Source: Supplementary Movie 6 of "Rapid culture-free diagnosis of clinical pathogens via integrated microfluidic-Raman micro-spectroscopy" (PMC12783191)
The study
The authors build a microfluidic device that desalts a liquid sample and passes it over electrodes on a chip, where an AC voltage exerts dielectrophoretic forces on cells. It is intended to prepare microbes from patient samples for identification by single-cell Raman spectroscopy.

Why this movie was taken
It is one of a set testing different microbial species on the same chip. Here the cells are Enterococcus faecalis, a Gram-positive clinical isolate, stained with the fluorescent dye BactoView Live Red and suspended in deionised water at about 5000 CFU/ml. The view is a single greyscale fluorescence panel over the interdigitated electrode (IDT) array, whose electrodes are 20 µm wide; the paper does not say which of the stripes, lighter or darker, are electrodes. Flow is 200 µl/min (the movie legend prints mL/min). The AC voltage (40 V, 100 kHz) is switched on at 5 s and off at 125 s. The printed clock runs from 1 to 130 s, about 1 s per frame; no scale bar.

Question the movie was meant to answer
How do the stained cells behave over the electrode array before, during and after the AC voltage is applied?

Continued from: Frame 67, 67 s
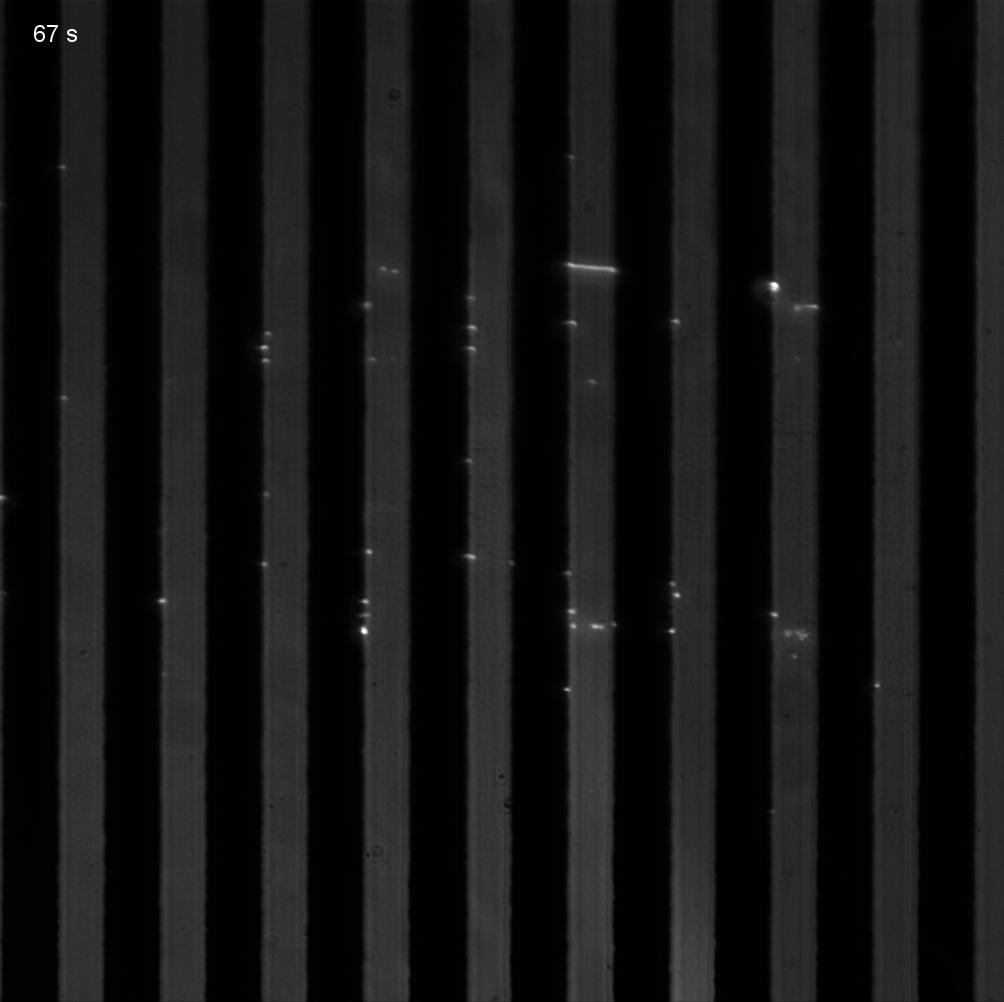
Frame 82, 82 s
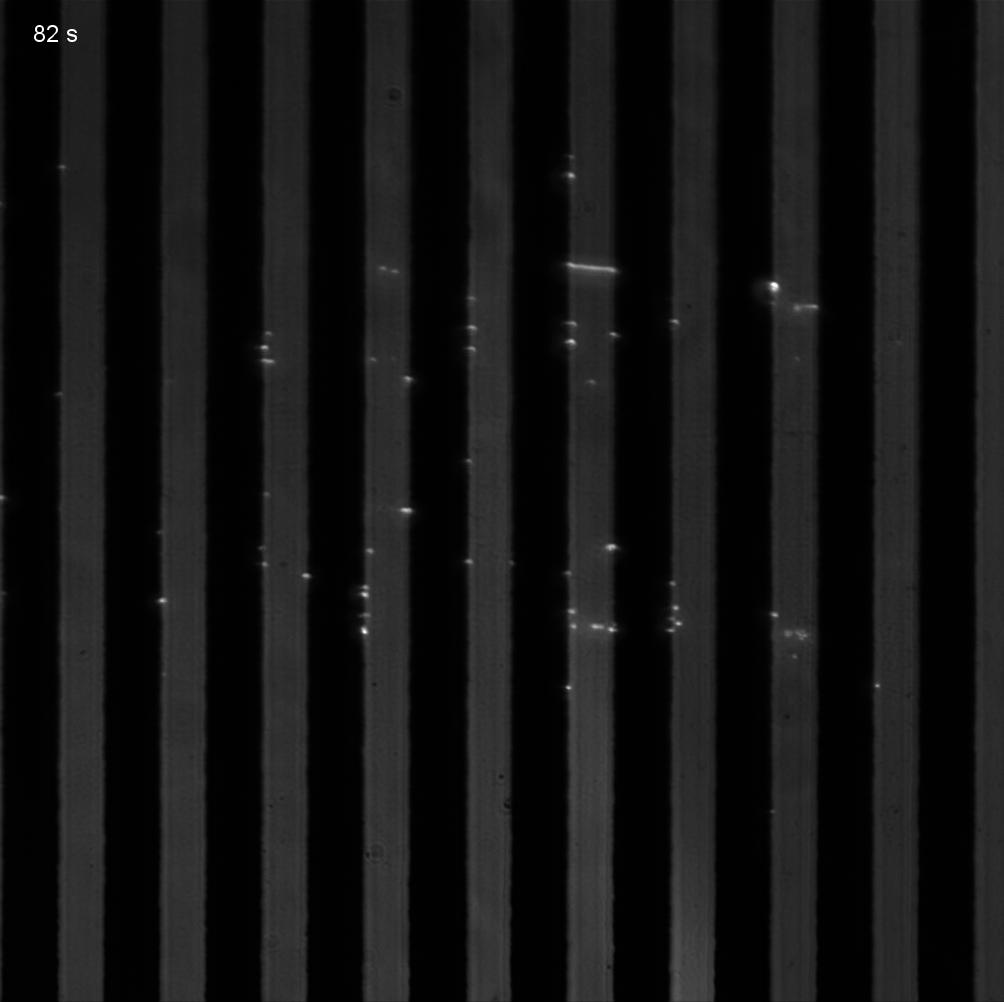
The enterococci are now being captured on right edges too, and they stay there. About five new cells or small clumps settle on right edges between 72 and 82 s. The first holds for at least ten seconds, and none visibly passes to the opposite edge. This weakens my 67 s idea that left edges are the firmer traps. Right edges can hold cells against drag, so the earlier bias may partly reflect arrival paths or local flow.

Left edges also gain cells, and gains outnumber losses. One left-edge spot is gone by 69 s, and a bright one gives way by 75 s to a dimmer one nearby.

Several gains are beside held cells, adding support for recruitment. One spot lengthens inward across its stripe by 75 s, probably cells linking along the field. However, a bright spot in a left-edge row shifts close to its neighbour by 82 s, so side-by-side repulsion, if present, does not fix the spacing. The bridging bar and brightest clump hold.

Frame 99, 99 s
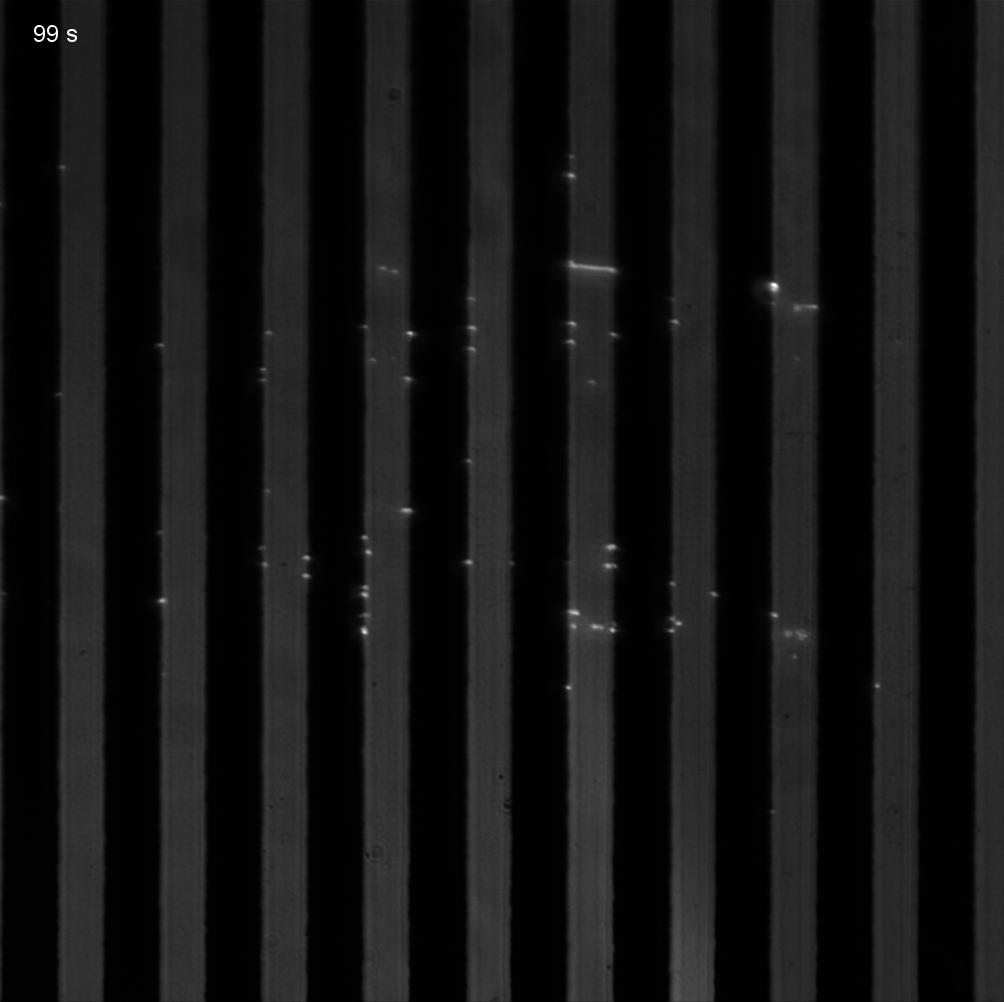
The field is still catching enterococci faster than it loses them, and left and right edges now gain about equally. Right-edge newcomers settle by 85, 88, 93 and 96 s, and all are still held at 99 s. This further weakens the idea that left edges trap better.

Three newcomers, on both left and right edges, land several micrometres along the edge from a cell already held, without touching it. That fits recruitment to a locally distorted field with side-by-side dipoles keeping apart, though shared arrival paths could do the same. Contact is not excluded: by 85 s one cell in a left-edge cluster closes up on its neighbours.

Slippage continues. By 88 s two neighbouring left-edge spots give way to a dimmer pair about 8 µm along, probably the same cells displaced together by local flow. Another left-edge cell shifts slightly, then is lost by 99 s as the spot opposite strengthens, possibly a rightward crossing, against my suggested leftward drag. The bridging bar and brightest clump hold.

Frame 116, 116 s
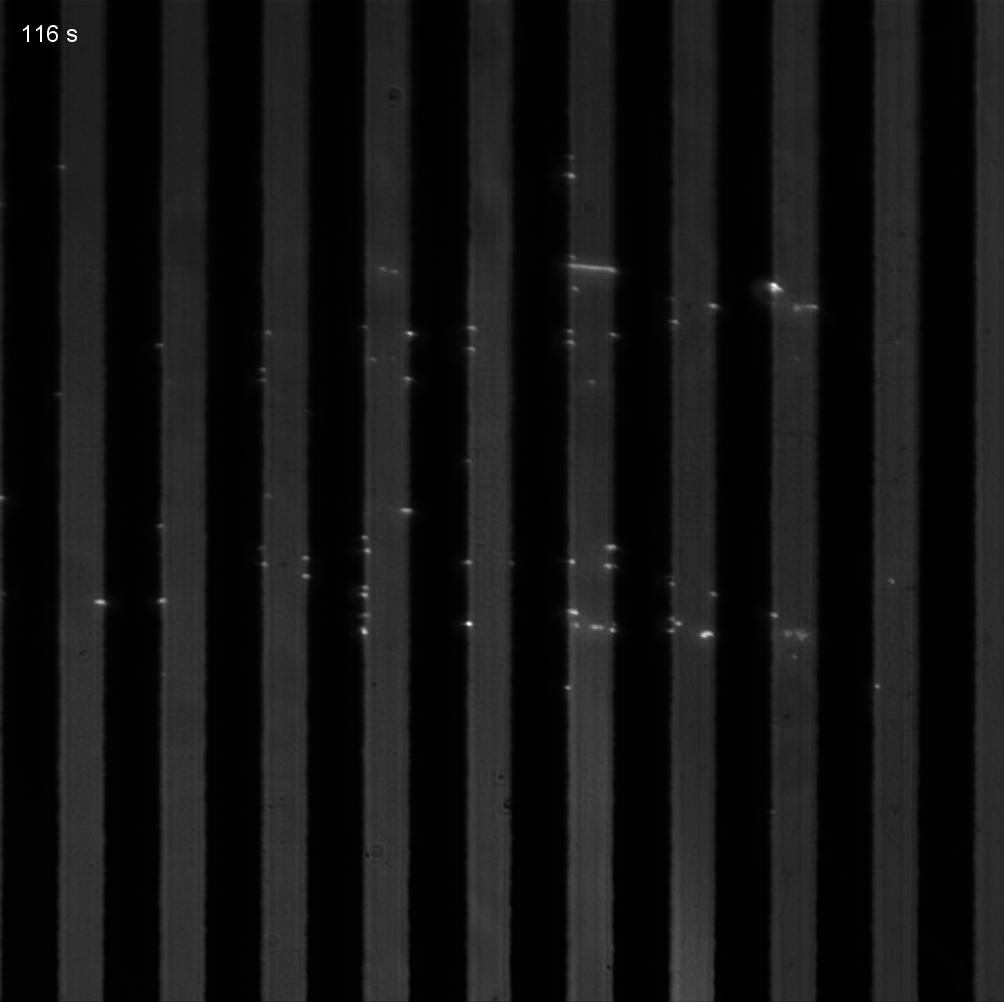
The field is still adding enterococci to the array, and now it also holds bright clumps. One settles on a left edge by 105 s and another on the leftmost full stripe's right edge by 107 s. Both are still there at 116 s, as is a bright clump seen just inside a right edge from 113 s. My earlier idea that bright clumps are short-lived therefore does not hold generally; their pull can evidently match the extra drag.

Dimmer newcomers also settle on left and right edges. One cell seen on a right edge at 102 s is replaced by a spot near mid-stripe at 103 s, which stays to 116 s. Probably the same cell moved inward, as leftward drag would allow. Its steady position does not show whether it has stuck to the surface or is still held by the field.

Turnover is low. One left-edge cell is lost, and a left-edge pair closes up by 116 s, so side-by-side spacing remains adjustable. The bridging bar and brightest clump hold. The voltage is still on, so release remains untested.

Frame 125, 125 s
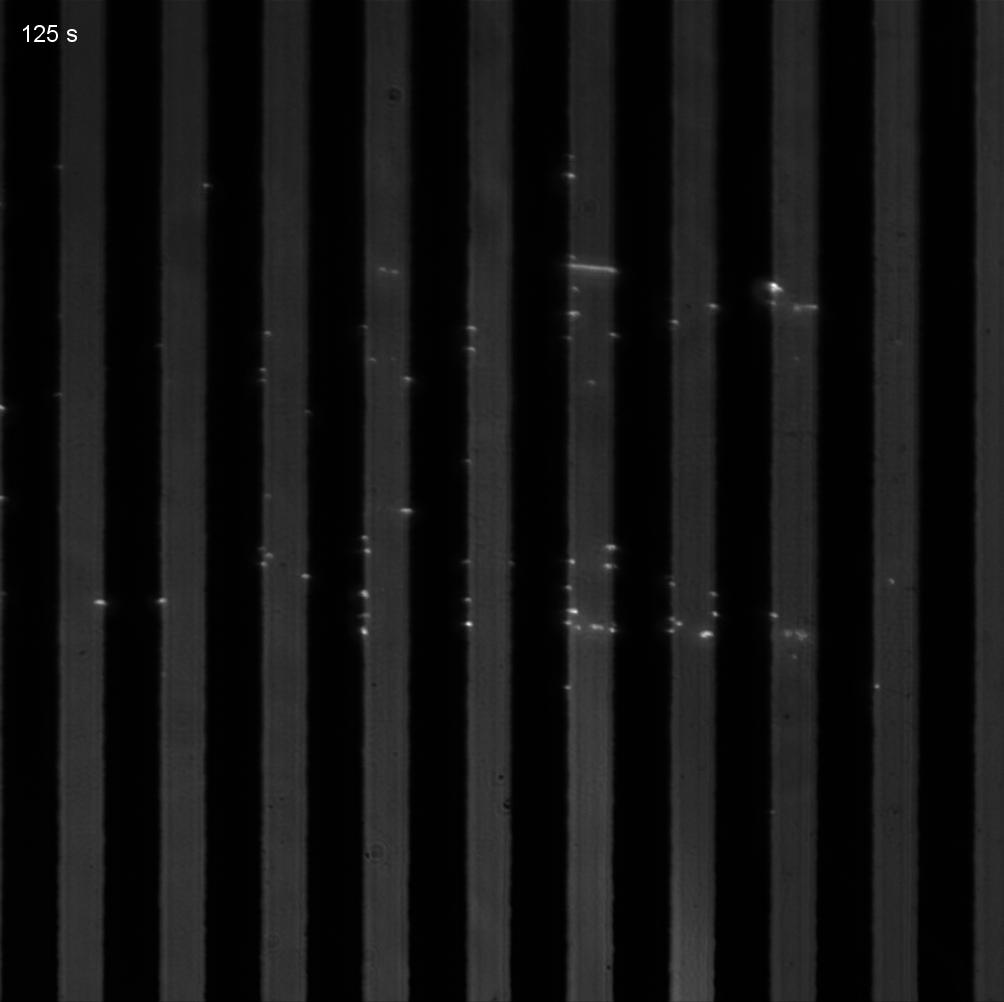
The field keeps capturing enterococci right up to its scheduled switch-off, and at 125 s there is still no general release. Newcomers settle on left and right edges, several by 121–122 s and one on a right edge by 125 s. The longer-lived bright clumps, including the brightest one, and the bridging bar all hold.

Losses continue alongside these gains. Between 121 and 122 s a right-edge cell disappears as one appears at nearly the same height on that stripe's left edge, beside two already held. This is probably another crossing, which supports leftward drag, though loss and replacement is possible. Another right-edge cell vanishes at about the same time without a matching spot opposite, so it may have washed away.

Two left-edge pairs each give way to a single spot by 121 s. One pair probably merged, whereas the dimmer result in the other suggests a cell was lost. If the cells are held purely electrically, they should start leaving with the flow once the field collapses; any that remain have probably stuck.

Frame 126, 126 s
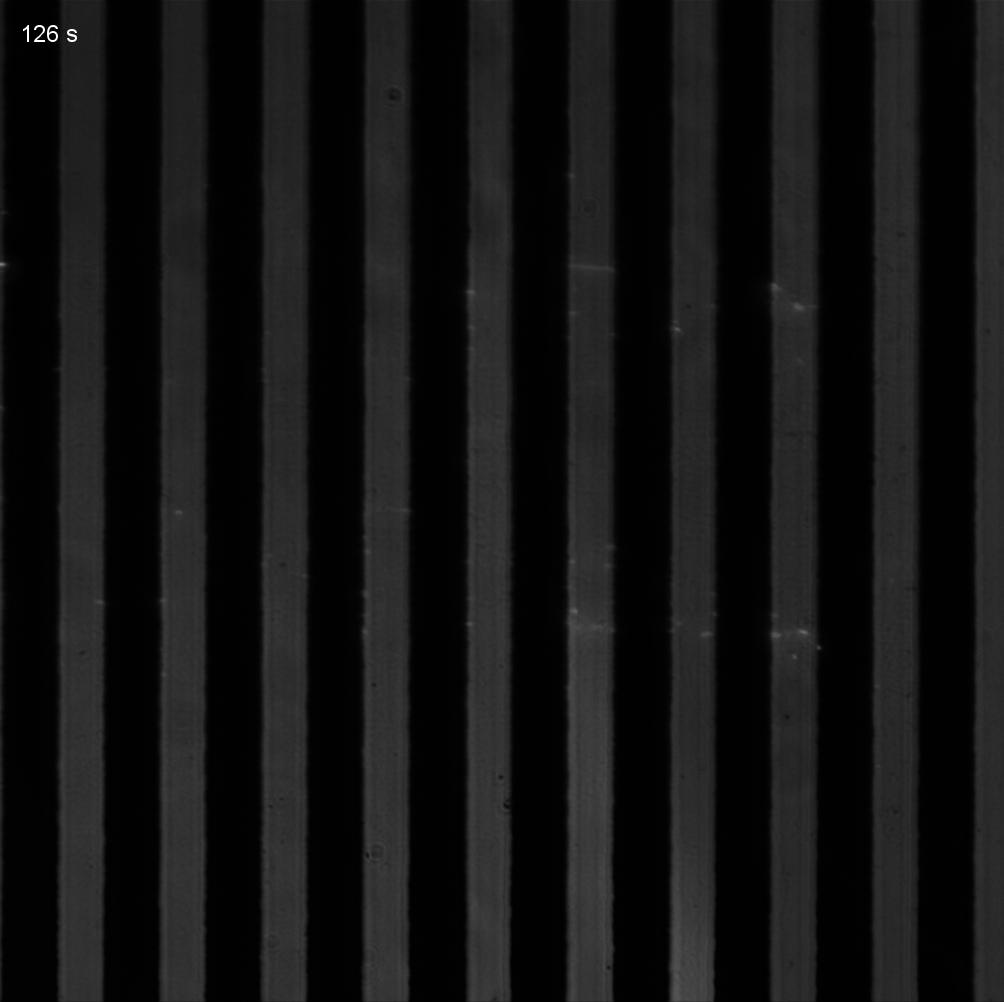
The enterococci are coming off the array within about a second of the scheduled switch-off, the general release that had been missing. Nearly every edge cell has gone or left only a dim trace exactly where it sat. The brightest clump and the bridging bar fade too, so the bar was probably a field-held chain rather than a fibre stuck to the chip. Single cells and clumps keep nearly the same small fraction of their brightness, roughly a sixth. Such uniform dimming suggests that they all left at nearly the same moment early in the exposure (or that the frame averages before and after), rather than peeling away one by one.

Without the dielectrophoretic pull, drag can carry the cells away. Part of the old mid-stripe cluster goes as a spot brightens on the nearest left edge, probably a member moving left; the cluster's other members remain, as expected for cells stuck to the surface. Several other mid-stripe spots are lost or nearly so, so I should not have treated position away from the edges as a sign of sticking.

About five sharp spots are new, on left edges, a right edge and mid-stripe. One sits only 3–4 µm from where a left-edge cell has gone. They look like settled cells rather than streaks, so some released cells may have touched down nearby, though one frame cannot separate that from cells in transit.

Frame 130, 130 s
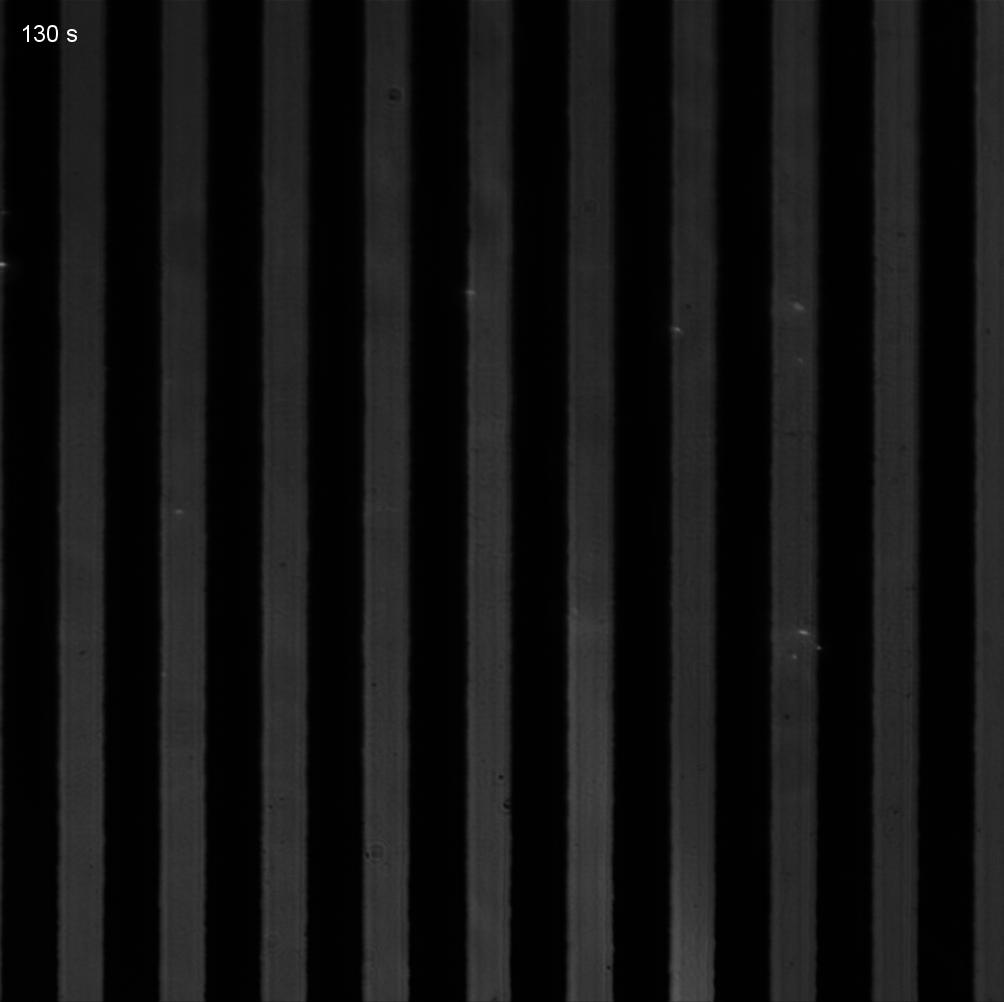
The enterococci have finished leaving: release is essentially complete by 127 s, and the array then stays unchanged to 130 s. The dim traces at capture sites at 126 s, including the bridging bar, are gone one second later. They were therefore probably cells leaving partway through the exposure, not cells that remained.

No new cells settle from 127 to 130 s, whereas several would have been expected at the roughly one new spot per second seen with the voltage on. If the flow continued, cells passing over the edges are no longer caught, so holding and capture both depended on the field. That matches reversible positive dielectrophoresis, with little lasting adhesion.

About ten spots persist, on left edges, one right edge and mid-stripe. Roughly half were there before the voltage, including what is left of the old cluster, and are probably stuck cells or debris. The other half first appeared at 126 s and do not shift or fade. They were probably released cells that touched down and stuck as the field collapsed, so a few cells did not wash clear, and those spots were not in transit. Since some mid-stripe spots survive while others left, my 126 s note dismissed position away from edges too strongly; it is an imperfect guide to sticking.

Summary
*Enterococcus faecalis* cocci drift passively in deionised water over the electrodes. In the AC field they should polarise more strongly than the medium and be pulled toward steep field gradients. With the voltage off, about a dozen spots are present at 1 s, and nothing new settles up to 5 s. From 6 s, stained cells settle on stripe edges, as expected for positive dielectrophoresis. Accumulation continues to 125 s, at a pace probably set by how often sparse cells arrive. Left edges receive most captures throughout; right edges gain lasting cells mainly after about 70 s.

The held population is a balance of capture and loss. Cells slip, vanish or seem to cross a stripe, mostly leftward. Many rearrange together in sudden jolts, at 17–18 s and above all at 58–59 s, when about half the held spots shift or vanish and the brightest clump sheds about a third of its signal. Some clumps last a second or two, others much longer. A bar bridging one stripe, probably a chain of cocci, holds from 9 s. At 126 s most cells vanish or dim, and by 127 s release is essentially complete. About ten spots persist to 130 s: about half predate the voltage, and half appeared at switch-off, probably released cells that touched down and stuck.

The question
The movie clearly shows voltage-dependent capture and release. Before voltage, no cells accumulate (1–5 s). During voltage, cells gather and mostly stay on edges (6–125 s; compare 1, 41, 67 and 116 s), despite leakage. Afterwards they leave within about two seconds (126–127 s), and none settles from 127 to 130 s.

The mechanism is answered only partly. Edge capture fits positive dielectrophoresis, but frequency and conductivity are not varied, and the electrodes are not identified. Chains lying flat across the lighter stripes suggest that these are the gaps, since in other work bead chains lie flat in gaps and stand upright over electrodes (PMC6187656). Free cells in transit are mostly invisible, so capture efficiency cannot be measured and leftward flow is only inferred from the crossings. The four seconds after release are a short test for lasting adhesion.

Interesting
1. Captures concentrate in two bands at similar positions along successive stripes (67 and 116 s), leaving one end of the view almost empty. Cells may arrive along a few flow lanes running across the stripes, although uneven field or surface could also do this. Fairly sure of the pattern, unsure of its cause. Tracer beads and repeats with a moved inlet would test it.

2. The bridging bar appears at full length at 9 s, when few cells had been captured, and fades with the field. In the companion *E. faecium* movie, comparable bars are beaded, and at least one lengthens over several seconds. The bar here may instead be a preformed enterococcal chain aligned by the field. Fairly sure it was field-held; unsure of its composition. High-magnification, faster imaging and chain-dispersed cells would test this.

3. The jolts at 17–18 and 58–59 s hit cells across the array at once, but displace them in different directions. A pulse from the pump, a passing bubble or a change in the applied field could do this. Sure of the synchrony, unsure of the cause. Logging pressure and voltage alongside the movie would separate these.

4. Several spots present before voltage, including a mid-stripe one still there at 116 s, are gone by 130 s, and the old cluster has lost members. Field exposure might loosen adhesion, or released cells might knock others free; defocus or fading is possible. Low confidence. Matched no-voltage runs and refocused imaging would test it.

